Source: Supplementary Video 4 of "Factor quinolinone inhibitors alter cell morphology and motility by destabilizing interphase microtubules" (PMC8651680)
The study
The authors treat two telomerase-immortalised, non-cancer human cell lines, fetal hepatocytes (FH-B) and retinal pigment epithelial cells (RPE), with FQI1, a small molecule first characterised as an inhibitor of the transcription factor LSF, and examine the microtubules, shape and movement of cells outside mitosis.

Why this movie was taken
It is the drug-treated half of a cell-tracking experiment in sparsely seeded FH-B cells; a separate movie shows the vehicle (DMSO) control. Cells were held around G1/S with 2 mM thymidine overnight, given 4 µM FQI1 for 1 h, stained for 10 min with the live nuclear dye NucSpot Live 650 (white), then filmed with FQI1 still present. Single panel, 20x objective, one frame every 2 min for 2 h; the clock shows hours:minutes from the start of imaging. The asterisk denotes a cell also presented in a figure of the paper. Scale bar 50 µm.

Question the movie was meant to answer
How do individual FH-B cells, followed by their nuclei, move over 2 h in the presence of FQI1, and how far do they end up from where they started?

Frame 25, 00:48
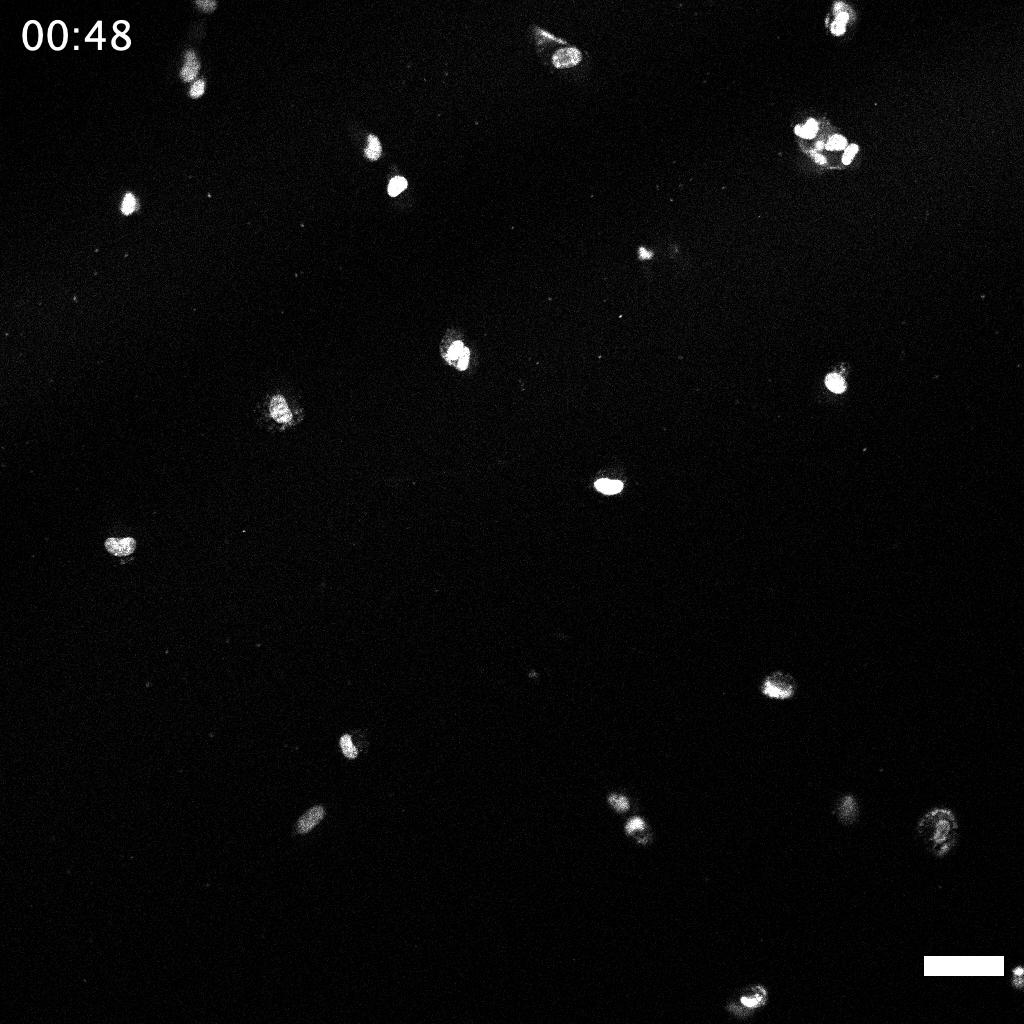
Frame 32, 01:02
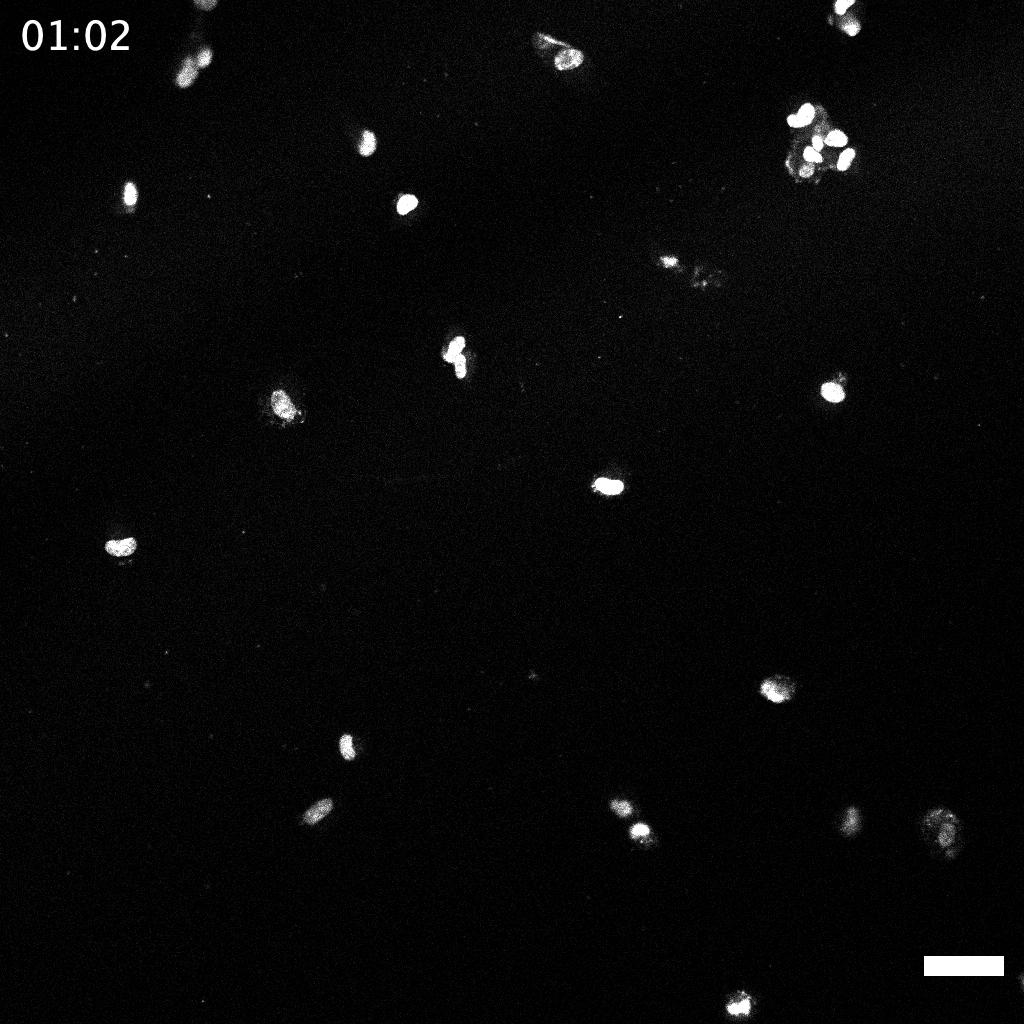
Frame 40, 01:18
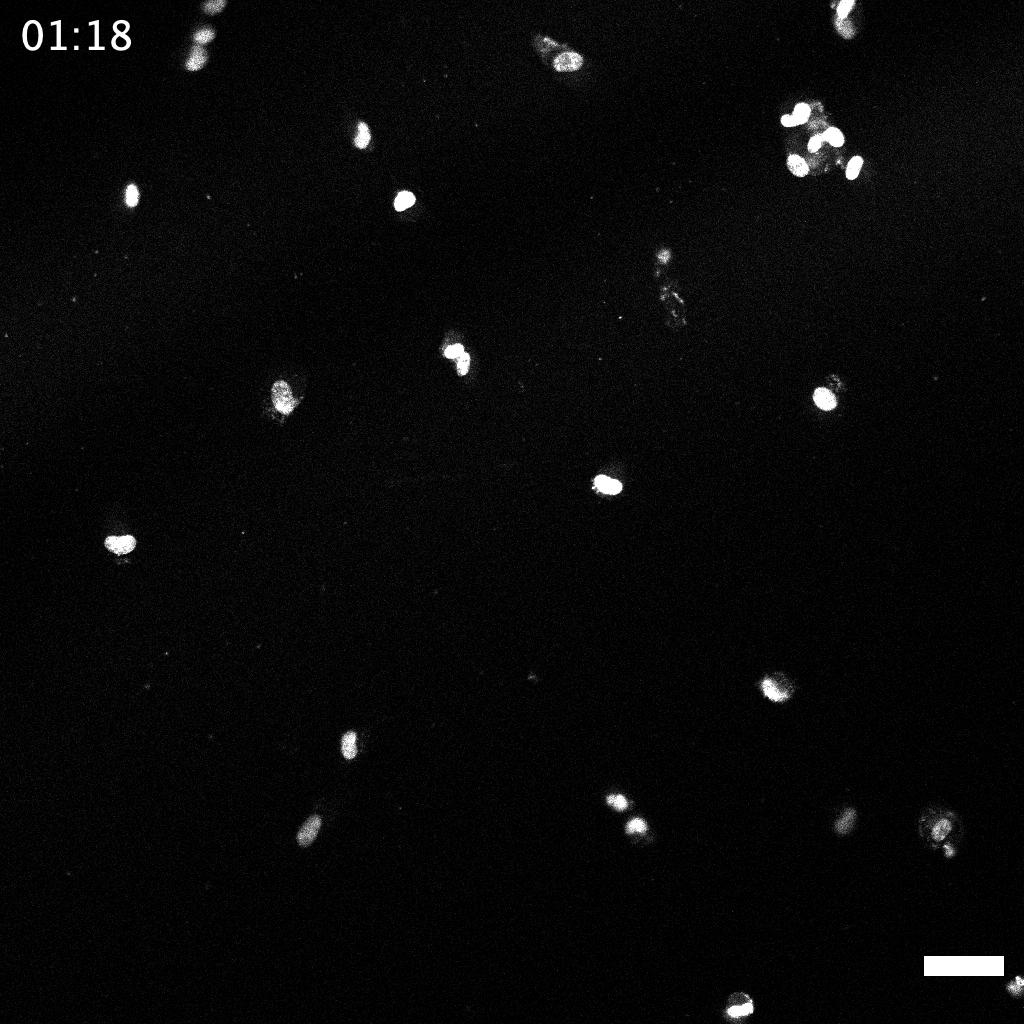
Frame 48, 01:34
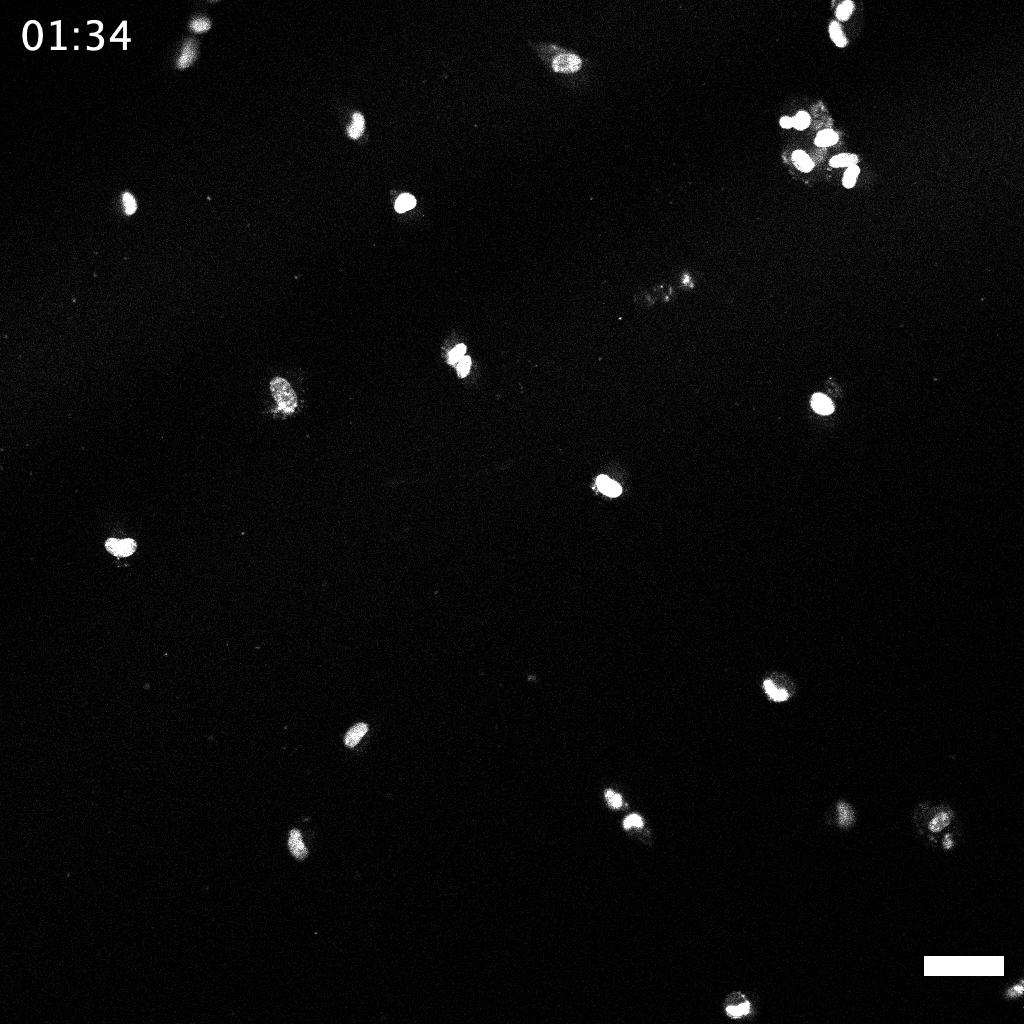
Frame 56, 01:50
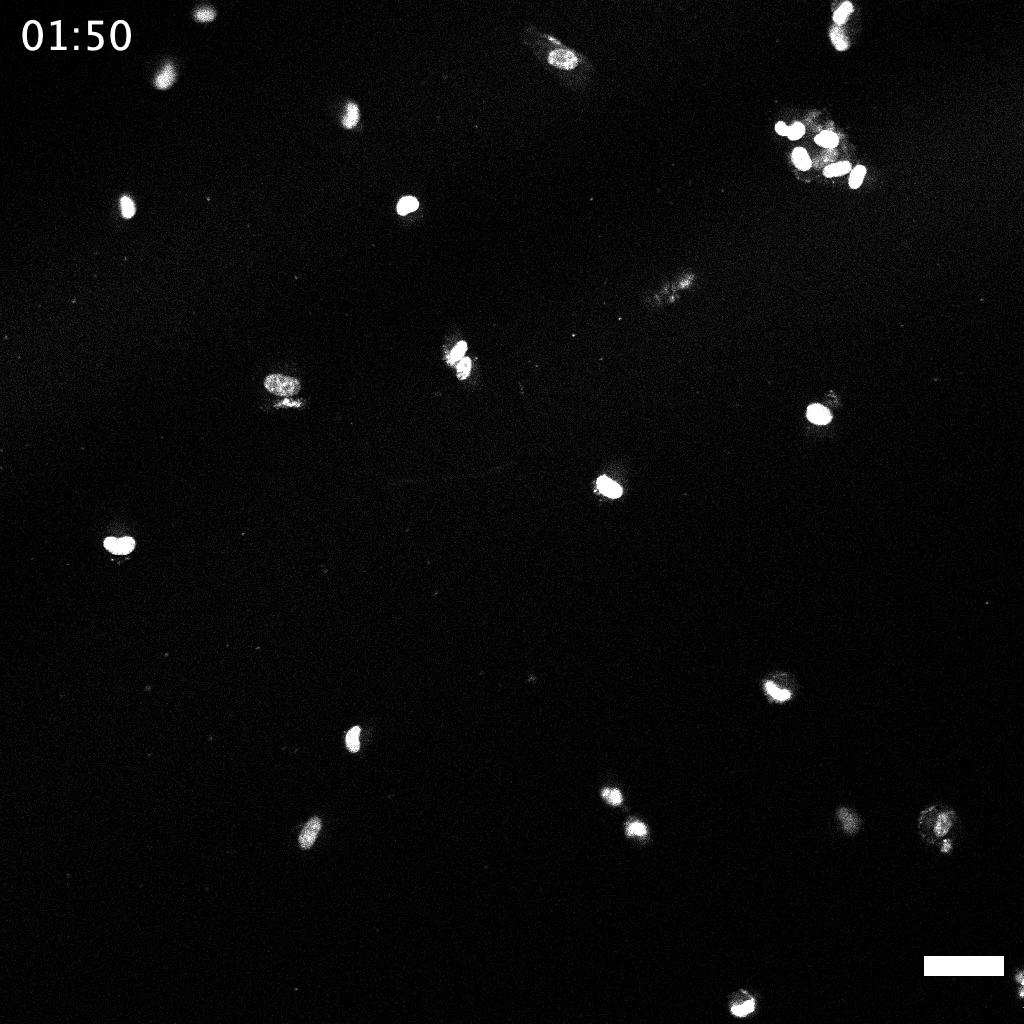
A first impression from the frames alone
The granular remnant turns about three quarters of a circle, one way, around the collapsed nucleus. The frames show the granular dye above the compact body at 00:36, to its upper right by 00:40-00:44, to its right at 00:48, lower right until about 01:04, below it by 01:08-01:24, lower left by about 01:32, and to its left by 01:56-02:00. That is roughly 270 degrees clockwise with little clear reversal. The spacing falls from roughly 35 µm to about 15 µm, and a thin strand seems to point from one to the other at 00:44 and 01:12. Earlier notes called this passive tumbling, but random tumbling should wander both ways. Inference: a twisted retraction tether may be unwinding, residual cortical actomyosin may have a handed bias, or slow fluid flow may push a tethered cell. The steady turn while the two parts draw together is unexplained.

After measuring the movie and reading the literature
One collapsed cell turns, probably by tumbling
In the one drug-treated cell we followed that shrank into a condensed nucleus with granular remains beside it, the pair turned clockwise by about 260 degrees in 84 minutes; both halves moved about equally and the dye appeared to turn the other way beforehand, so slow tumbling is the likeliest, though untested, cause.

What could not be tested comes first: one collapsed cell, a nuclear dye only, no flow measurement, and no valid survey of other cells (a check failed). The cause of the turn is therefore inferred.

The central cell begins with an oval nucleus and, within about 25 minutes, shrinks to a small bright body; dim granular material then becomes visible beside it. The first reader noticed that this material seems to travel about three quarters of a circle around the body. Tracked at every frame, the turn is real in 1 of 1 such cell: 259 degrees clockwise on screen between 00:36 and 02:00, with no smoothed reversal above 12 degrees. Independent random steps rarely do this (p about 0.003, fading to 0.064 for 16-minute blocks), though cell and start frame were chosen after the fact.

The description needs three changes. First, the nucleus is not a hub: its movement supplies 140 degrees of the turn and the granules' 123. From 00:58 on the granular patch points along the joining line to within a median 10-16 degrees, as if the remnant swings round together; before that the mismatch is 34 degrees, so the early part is not rigid. Second, the parts do not steadily draw together: spacing drops to 12 µm, rebounds to 36 µm and ends near 15 µm, and 40% of the turn happens in the first 14 minutes. Third, the window begins just after an apparent reversal: the dim dye earlier moved roughly 200 degrees the other way. That haze is faint, intermittent and perhaps different cytoplasm.

Brightness jumps about 20% per frame, against at most 4% in six other nuclei, some saturated, which suggests movement through focus. One loose-looking rod in movie 2 turned about 125 degrees one way and about 80 back; that is half this cell's run, and a different object.

Slow tumbling of a dying, barely attached cell is the best account (about 65%), but the one-way trend requires some steady bias on top of random motion: slow flow, a tether, or contraction. A handed actomyosin cortex is unlikely: the nearest opened paper describes clockwise rotation inside attached Caco-2 cells, several times slower, and one cell cannot establish handedness.

I found no mention of the event in the source paper. Its nearest statement is that FQI1 makes FH-B movement "oscillatory and stochastic"; Fig. 5 shows another cell and start-to-end distances, and Fig. 3 compaction. The supplementary figure images were not viewed. What remains new is one angle trace.

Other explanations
1. Untwisting or shortening tether (about 16%). For: one-way trend, slowing, short final spacing, faint strands (frames 22-24, 33, 37). Against: spacing re-extends from 12 to 36 um mid-turn, the turn is uneven, and the earlier turn was apparently opposite. Untested: no membrane label.
2. Blebbing or contraction as the main cause (about 12%). For: the paper reports blebbing with myosin activation; the bodies jump, fold and are non-rigid in frames 19-29. Against: nothing decisive; no membrane or actin channel.
3. Handed actomyosin cortex (about 4%). For: clockwise nuclear rotation in Caco-2 cells survives nocodazole (PMC12387757). Against: those cells are attached, rotation is internal at about 50 degrees/h, here about 185 degrees/h with both ends moving and an apparent earlier reversal. One cell cannot show handedness.
4. Two unrelated objects (about 3%). Against: linking haze in frames 18-24 and joint motion for 84 min.

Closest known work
Nearest opened: PMC12387757 (passages): clockwise nuclear and cytoplasmic rotation in attached Caco-2 cells, about 50 degrees/h, stopped by latrunculin, unaffected by nocodazole. Same: clockwise as seen on screen. Differs: attached living cells, internal rotation, 22 cells in its rate figure against our one.
PMC8651680 (source, opened): same cell line and drug; compaction, blebbing and stochastic motion, no rotation found.
Abstract only: PMC7339229, blebbing by microtubule-depolymerizing agents through GEF-H1/Rho/ROCK/MLC2; PMC6414319, dynamic and apoptotic blebbing in stem cells. Neither abstract mentions rotation.
Left as new: only an angle trace of one collapsed cell in this treatment. A search for turning of detached dying cells returned mostly bacterial tumbling, so "known kind" rests on general knowledge that loose cells tumble, not on a citation.

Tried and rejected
First-pass tracking confused nucleus and granules in several frames and was replaced by seeded tracking. An automated halo-angle survey of other cells in movies 3 and 4 gave turns of hundreds of degrees, up to 1342, in cells with neighbours or nearly symmetric halos; it was judged unusable, so there is no valid count of turning in other cells for or against the claim. An earlier version returned no output. First-pass early-haze angles were contaminated by fixed specks and replaced by speck-filtered ones. Step autocorrelation was near zero at one frame (0.04) and mixed beyond, which fits a steady bias plus noise rather than slowly wandering motion, and so does not favour purely random tumbling. Medium flow was not measured.

